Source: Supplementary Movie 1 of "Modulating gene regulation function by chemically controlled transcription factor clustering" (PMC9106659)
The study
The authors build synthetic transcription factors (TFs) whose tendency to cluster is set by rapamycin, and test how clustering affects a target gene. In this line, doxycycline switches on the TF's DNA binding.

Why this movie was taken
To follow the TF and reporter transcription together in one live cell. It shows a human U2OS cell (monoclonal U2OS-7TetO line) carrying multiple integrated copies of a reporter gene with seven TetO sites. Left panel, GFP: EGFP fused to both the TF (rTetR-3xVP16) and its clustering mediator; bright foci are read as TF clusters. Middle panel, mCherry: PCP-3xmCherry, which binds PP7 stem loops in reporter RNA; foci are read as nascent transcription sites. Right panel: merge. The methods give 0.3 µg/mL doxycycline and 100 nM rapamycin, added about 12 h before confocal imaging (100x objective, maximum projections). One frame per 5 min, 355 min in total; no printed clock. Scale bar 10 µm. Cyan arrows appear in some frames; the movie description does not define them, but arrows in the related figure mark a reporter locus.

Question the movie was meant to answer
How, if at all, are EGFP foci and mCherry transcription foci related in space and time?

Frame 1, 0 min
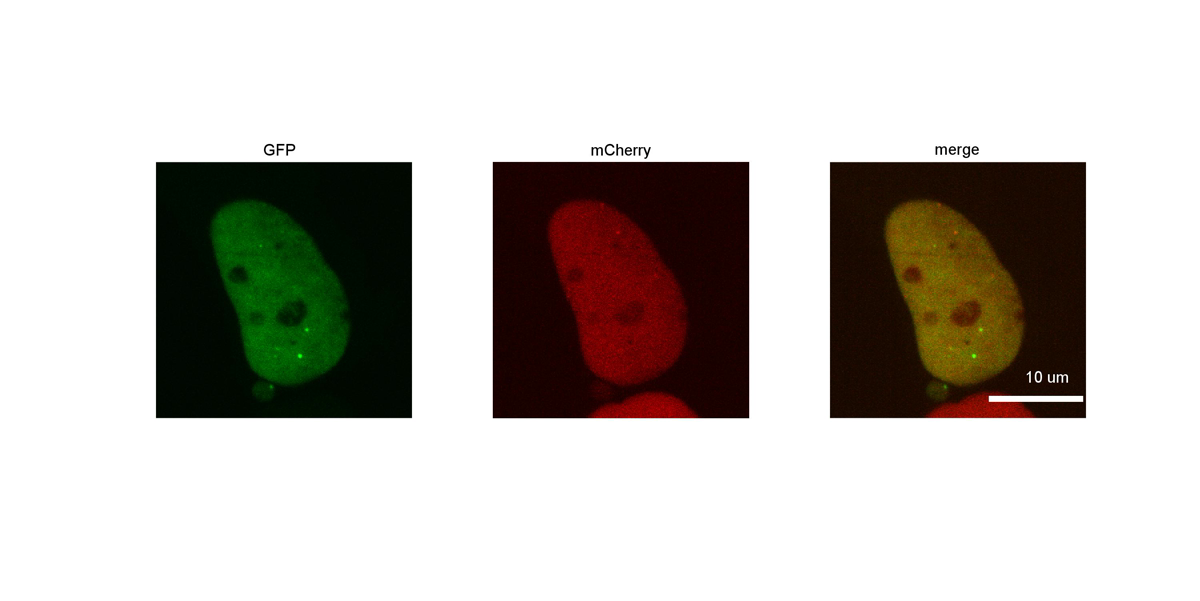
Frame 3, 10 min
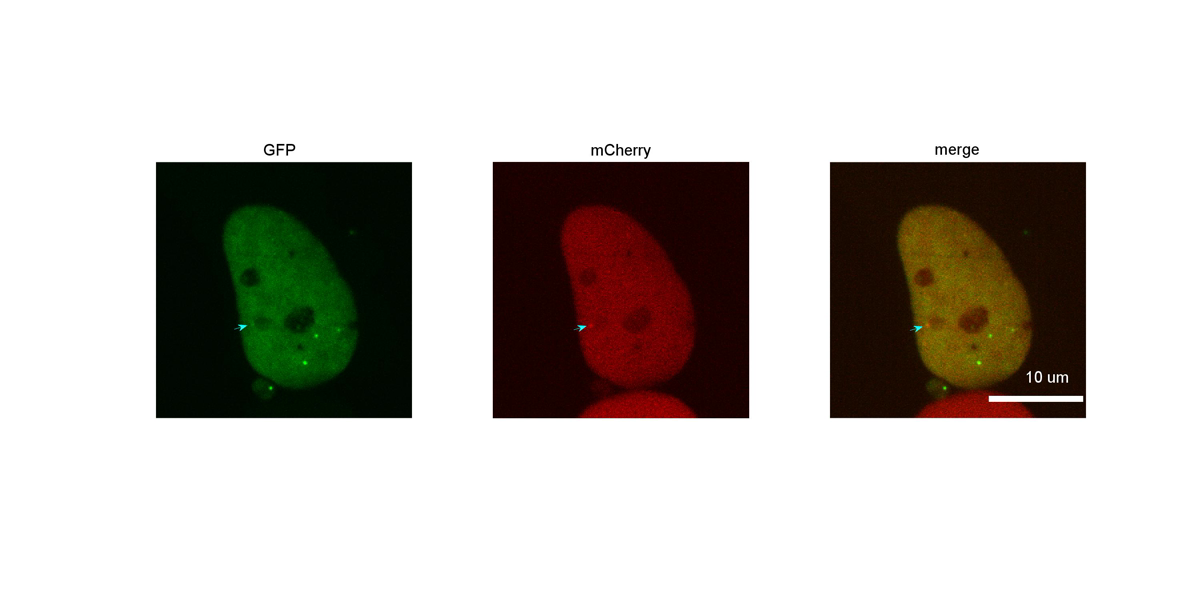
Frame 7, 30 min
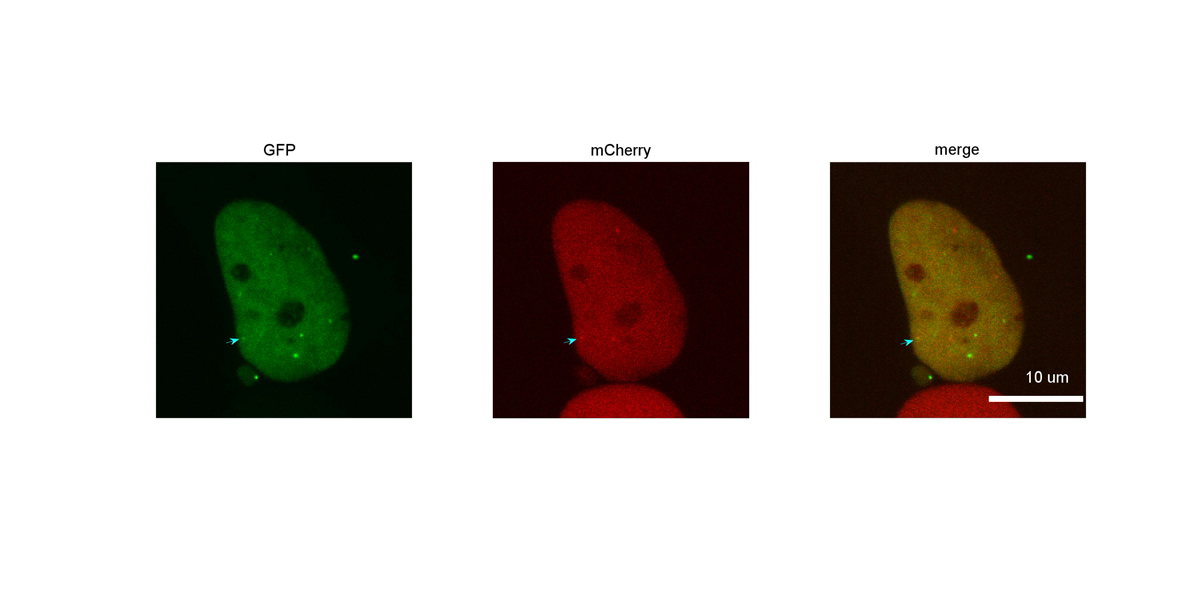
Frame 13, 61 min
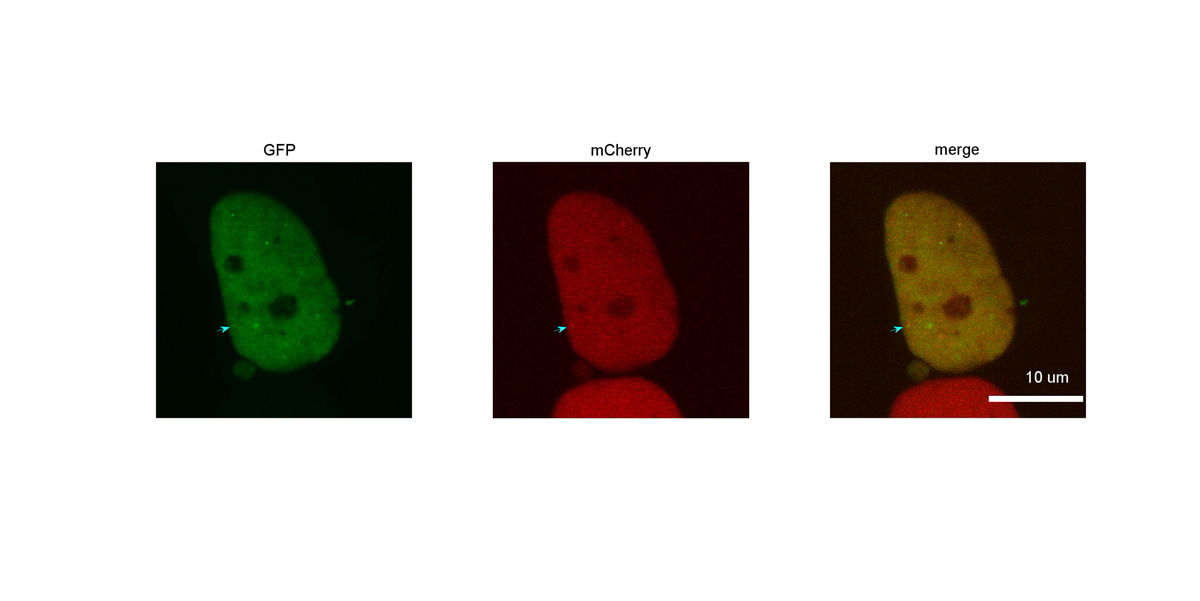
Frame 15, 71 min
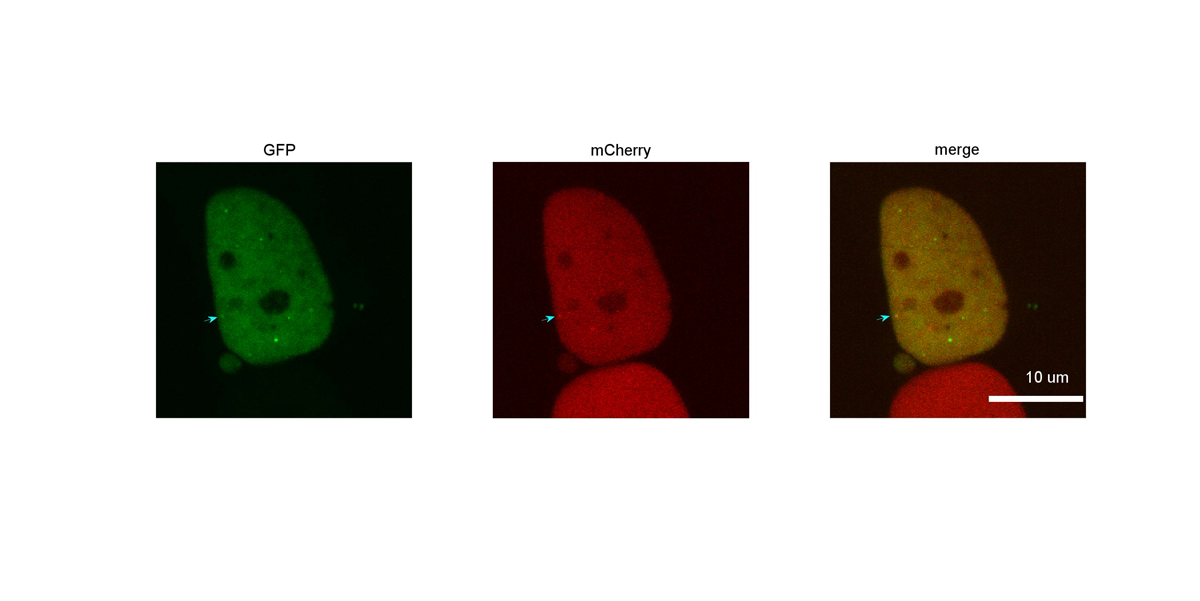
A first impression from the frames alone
Weak EGFP enrichment appears at a reporter only around the time it fires. Seen/measured in the notes: averaged over 63 clear PCP foci, firing loci hold about 11% more EGFP than their surroundings, against about 1% at the same places 15 to 30 min earlier or later, about 6% one frame before and about 4% one frame after. Inference: under constant doxycycline and rapamycin, activator occupancy may itself pulse at a gene rather than sit there permanently. It may help start the burst, or an active locus with nascent RNA and polymerase may draw activator in. The slight excess before over after hints at activator leading but is not resolved at 5 min. Alternatives are a locus moving in and out of the imaged depth, which would raise both signals together, errors in tracking the silent locus, and residual crosstalk, which the EGFP-poor, PCP-rich neighbour makes less likely.

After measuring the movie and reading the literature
Activator enrichment at firing genes, partly kept between bursts
In one cell, a synthetic activator is on average about 12% more concentrated at reporter genes seen transcribing, but its apparent absence at other times cannot be trusted, because unlit genes are hard to follow and, in short gaps between bursts, still show some excess on average.

The decisive test cannot be run here: nothing marks the gene when it is not transcribing. That limits any claim that activator leaves it.

A gene that fires in bursts under constant activator raises the question of whether activator comes and goes with each burst. The first reader saw EGFP-tagged activator enriched at reporters as they fired and nearly absent 15 to 30 minutes either side.

The enrichment at firing genes is real in this one cell, as an average. At 133 PCP foci EGFP stood 14.6% above its surroundings against 2-3% at matched random places. Of these foci 123 exceed the random median, but only 80 its 95th percentile. Printed arrows do not explain it, bleed-through could give about two points, and nuclear texture shared by both colours another one or two.

The word "only" is the weak part. Re-found foci lie a median 2.3 pixels from the prediction after one frame and 4.5 after five, while the EGFP spot is two to three pixels in radius. Followed the same way, obvious EGFP clusters drop from 68% to 18% in a frame, though a small search nearby recovers 42-44%. The method would report disappearance of something still there.

I therefore took frames between two firings of the same site, within 20 minutes, and interpolated its position. EGFP was 10.0% when firing, 6.5% when PCP was below threshold, and 3.1% at random. The silent value also beats places matched for PCP level and depth (3.6%) and displaced places in the same frames (2.0%). About half the excess is retained, with an interval of 26-89%. Against this, only 40 of 56 silent frames exceed the random median, 8 of 13 sites have raised silent means, a wider disc measure is inconclusive, and weak PCP persists in those frames. Firing exceeds silent in 8 of 11 sites, but the simple test gives p=0.067. A lead of activator over RNA is not secure, and one measure reverses it.

My reading is a weakly enriched site with somewhat more activator during firing, at about 55%. Binding to TetO, cause, order and long silences are untested. The other movie lacks EGFP.

The paper already describes clusters binding and leaving transcription sites, and its review file gives PCP present 66.8% of the time when EGFP is at a locus. The nearest outside result is the time-averaged Bicoid enrichment at active hunchback; a Dorsal study dropped off-time measurements for the same interpolation problem. What is left is a modest further case and a useful warning.

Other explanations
(a) TF is present only with each burst and absent between (first reader). FOR: sharp lag-0 peak; firing above silent in 8 of 11 sites; paper's on/off traces; weak PCP in 'silent' frames. AGAINST: silent frames exceed matched random and displaced controls. About 15%. 
(b) Constant occupancy, fall wholly positional. FOR: retained fraction reaches 0.89; disc shows no firing/silent difference (p=0.135). AGAINST: point and local-maximum bootstraps exclude zero difference. About 15%. 
(c) The site changes depth, dimming both colours. FOR: projections; weak EGFP-PCP correlation among foci (r=0.25). AGAINST: 9 slices covering the cell, maximum projected, though spacing is coarse. Not directly tested; about 10%. 
(d) Crosstalk or shared texture: perhaps 2-4 of the 15 points, insufficient alone; about 5%. 
(e) Active gene or nascent RNA draws activator in, versus activator starting the burst: not separable at 5 min; a mechanism within the best explanation or (a).

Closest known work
NEAREST: PMC6307861 (Mir 2018, opened in passages): Bicoid and Zelda hubs meet active hb transiently, giving a time-averaged Bicoid enrichment. Same kind of weak averaged enrichment; differs in fly embryo, native TFs, fast light-sheet. Left as new: only the burst-aligned average for a synthetic TF in one human cell, with a tracking control. 
PMC9106659 (source, opened in passages): transient cluster association with firing sites; thresholded clusters and example traces. 
PMC12026892 (Dorsal preprint, opened in passages): MS2-Dorsal cross-correlation, near-instantaneous enrichment with gene-specific lags. 
PMC13651869 (Dorsal, opened in passages): hub persistence scales with binding sites, weak link to bursts; off-time metrics excluded because of interpolation errors, the weakness found here. 
PMC9768169 (STREAMING-tag, opened in passages): DNA label; Pol II and BRD4 nearer Nanog when ON, mediator subunits in both states; Nanog more mobile when OFF; cofactors, not activator. 
PMC10287935 (Gal4, opened in passages): clusters overlap GAL loci without changing GAL10 output. 
PMC10191856 (GAL10, opened in passages): Gal4 binding and RSC act before each burst; no TF imaging seen in the passages read. 
PMC2858074 (VP16 at an array, search abstract only): induction, not bursts.

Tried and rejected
Local patch matching did not reduce position error. Disc-integrated EGFP, meant to tolerate misplacement: net of random at 4 px it fell from about 3.05 at lag 0 to 2.4 (before) and 1.4 (after), and near 1.4 (early) or 0.3 (late) at longer lags; wide discs drift with lag, so it neither confirms nor excludes retention. Arrow ink, bleed-through, texture as full explanations: rejected. EGFP lead: suggestive only, and reversed by one measure. Shorter bracket sets (gap 2 to 4 separately) gave firing/silent p from 0.02 to 0.35. Neighbour masks failed in checks, repeated in 31. No near-duplicate frames. Searches (14-16, 21-22, 33-34, 38) gave no direct match.

